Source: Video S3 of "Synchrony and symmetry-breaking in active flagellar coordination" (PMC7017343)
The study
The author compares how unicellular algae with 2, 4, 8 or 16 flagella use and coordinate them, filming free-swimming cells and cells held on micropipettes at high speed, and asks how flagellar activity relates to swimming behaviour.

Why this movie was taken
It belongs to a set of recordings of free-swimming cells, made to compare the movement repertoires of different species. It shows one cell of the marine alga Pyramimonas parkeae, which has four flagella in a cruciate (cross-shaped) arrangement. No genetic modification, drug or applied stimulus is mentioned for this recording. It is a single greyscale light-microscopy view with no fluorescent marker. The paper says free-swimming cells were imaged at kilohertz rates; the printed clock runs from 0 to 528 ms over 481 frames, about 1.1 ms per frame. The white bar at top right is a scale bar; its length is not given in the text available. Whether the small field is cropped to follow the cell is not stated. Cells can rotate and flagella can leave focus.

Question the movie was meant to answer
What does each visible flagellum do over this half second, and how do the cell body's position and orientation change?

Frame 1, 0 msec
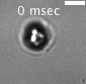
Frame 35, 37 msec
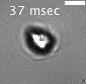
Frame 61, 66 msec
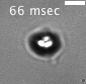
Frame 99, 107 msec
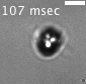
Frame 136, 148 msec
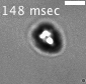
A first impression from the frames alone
The cell appears to run on one flagellum, or one same-side group, for dozens of beats. Seen: each beat gives one counterclockwise swing and one small advance. Where strands are visible, they extend and sweep on the outer flank, and no matching inner-flank sweep was seen. Curved lines hug the body margin in several frames (for example 1, 14, 193, 206), as folded flagella might, although fringes could look similar. Established: with negligible inertia, two similar opposite flagella beating together should largely cancel each other's turning, and two alternating full-strength pairs should push about twice per cycle. Inference: only part of the flagellar set may be driven while the rest are idle or weak. That would be sustained selective activation within one cell, used as a spinning or reorienting mode, and not a whole-cell on/off switch. Nothing in the background predicts it. Hidden out-of-plane flagella are the main alternative.

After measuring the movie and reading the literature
One of four flagella turns the cell
This four-flagellated alga keeps turning one way because one flagellum on one side does nearly all the visible beating, about 72 strokes a second, and the paper's own figure legend already says a single flagellum is active.

Two needed tests fall short. The first reader's twice-beat test was run and does not discriminate: the 2f component is small here, but equally small in SV5, where two flagella are reported beating. Whether the other three flagella are present and idle cannot be tested at 86 by 84 pixels in one focal plane; body-stabilised averages did not reveal them.

What is seen is a cell turning counterclockwise in discrete kicks, one about every 14 ms, or about 72 per second. Each swings the body roughly 15-30 degrees forward, usually followed by a smaller recoil.

The useful evidence is where the strand sweeps. I measured image activity in a ring outside the body and rotated it into the cell's own frame. Where visible, one clockwise streak per beat appears in the same body sector from about frame 28 to 330, while the cell makes about one full turn. Outer activity exceeded opposite activity in 23 of 25 beats, but only 13 of 25 passed a strict rule; one beat was reversed and one tied. Before a neighbouring cell arrived, outer exceeded opposite in 15 of 16 beats, with 243 samples against 42; in a ring farther from the halo it was 179 against 10. Some beat-locked signal does occur on the opposite side. Early on it hugs the halo and nearly vanishes in the farther ring; later it coincides with the neighbour.

Could the method see an inner stroke? Adding a mirrored copy of the strand raised clear opposite-side detections from 1 to 13 of 16 beats. A half-contrast copy gave only 4 of 16. SV5 also shows two mirror-image streak trains on opposite flanks. So a matching inner stroke is unlikely, while a faint or out-of-plane one is not excluded.

The pixels therefore support a one-sided driver in this one cell. Exactly one flagellum is the author's reading, made from the original data: Figure 2f is captioned as 'a single actively beating flagellum'. The text names partial activation as the cause of looping tracks and lists P. parkeae. Figure 3b and Figure S1 show partial activation in a relative. PMC7616082 links deactivating subsets of flagella to curved tracks in P. octopus. Cause and any use as a reorienting mode are untested here.

The finding is real and is the published point of the movie. The only leftover is a longer beat interval near the neighbour, over five intervals in one encounter, which is a weak lead.

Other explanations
1. Weak or out-of-plane strokes by other flagella (about 15% that some exist; about 7% that they match the visible one). For: one focal plane; half-contrast strokes are mostly missed; the harmonic test cannot exclude them. Against: sustained one-way turning and an almost silent opposite flank in the farther ring, 179:10.

2. Two same-side flagella beating together (about 12%). For: double lines in some frames (72, 84, 226, 271). Against: the lines move together and look like the two edges of one defocused filament; the author says one.

3. Other flagella missing or damaged instead of quiescent (about 15%; compatible with one beating). For: idle flagella not identified; the paper notes captured cells can shed flagella. Against: the author presents it under partial activation. Undecided in the pixels.

4. Turning imposed by the neighbour or a wall (under 3%). Against: present from frame 1, before the neighbour arrives at about frame 206.

5. Splicing or dropped frames (under 2%). Against: the frame-difference trace is beat-periodic without isolated jumps.

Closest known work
PMC7017343 (opened; source, nearest): same cell, same claim. Left as new: only the beat rate, body-frame sweep map and mirrored-strand control, which are measurements and not a finding.
PMC7616082 (opened, keyword passages): P. octopus deactivates subsets of flagella in sequence, giving torque imbalance and curved tracks. Same mechanism; eight flagella, transient, on the way to a stop.
PMC3973360 (opened, keyword passages): Chlamydomonas made uniflagellate by mechanical removal. One beating flagellum, but imposed and on a held cell.

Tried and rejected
Twice-beat spectrum: rejected as evidence because SV5, with two active flagella, gives the same small 2f fraction. Ellipse orientation and linear velocity after the neighbour arrives: rejected for mask jumps. Raw opposite-sector maximum: rejected because halo and text raise it; replaced by a temporally high-passed ring. Body-stabilised medians for idle flagella: inconclusive. No hydrodynamic model was fitted; no multi-plane data exist here.

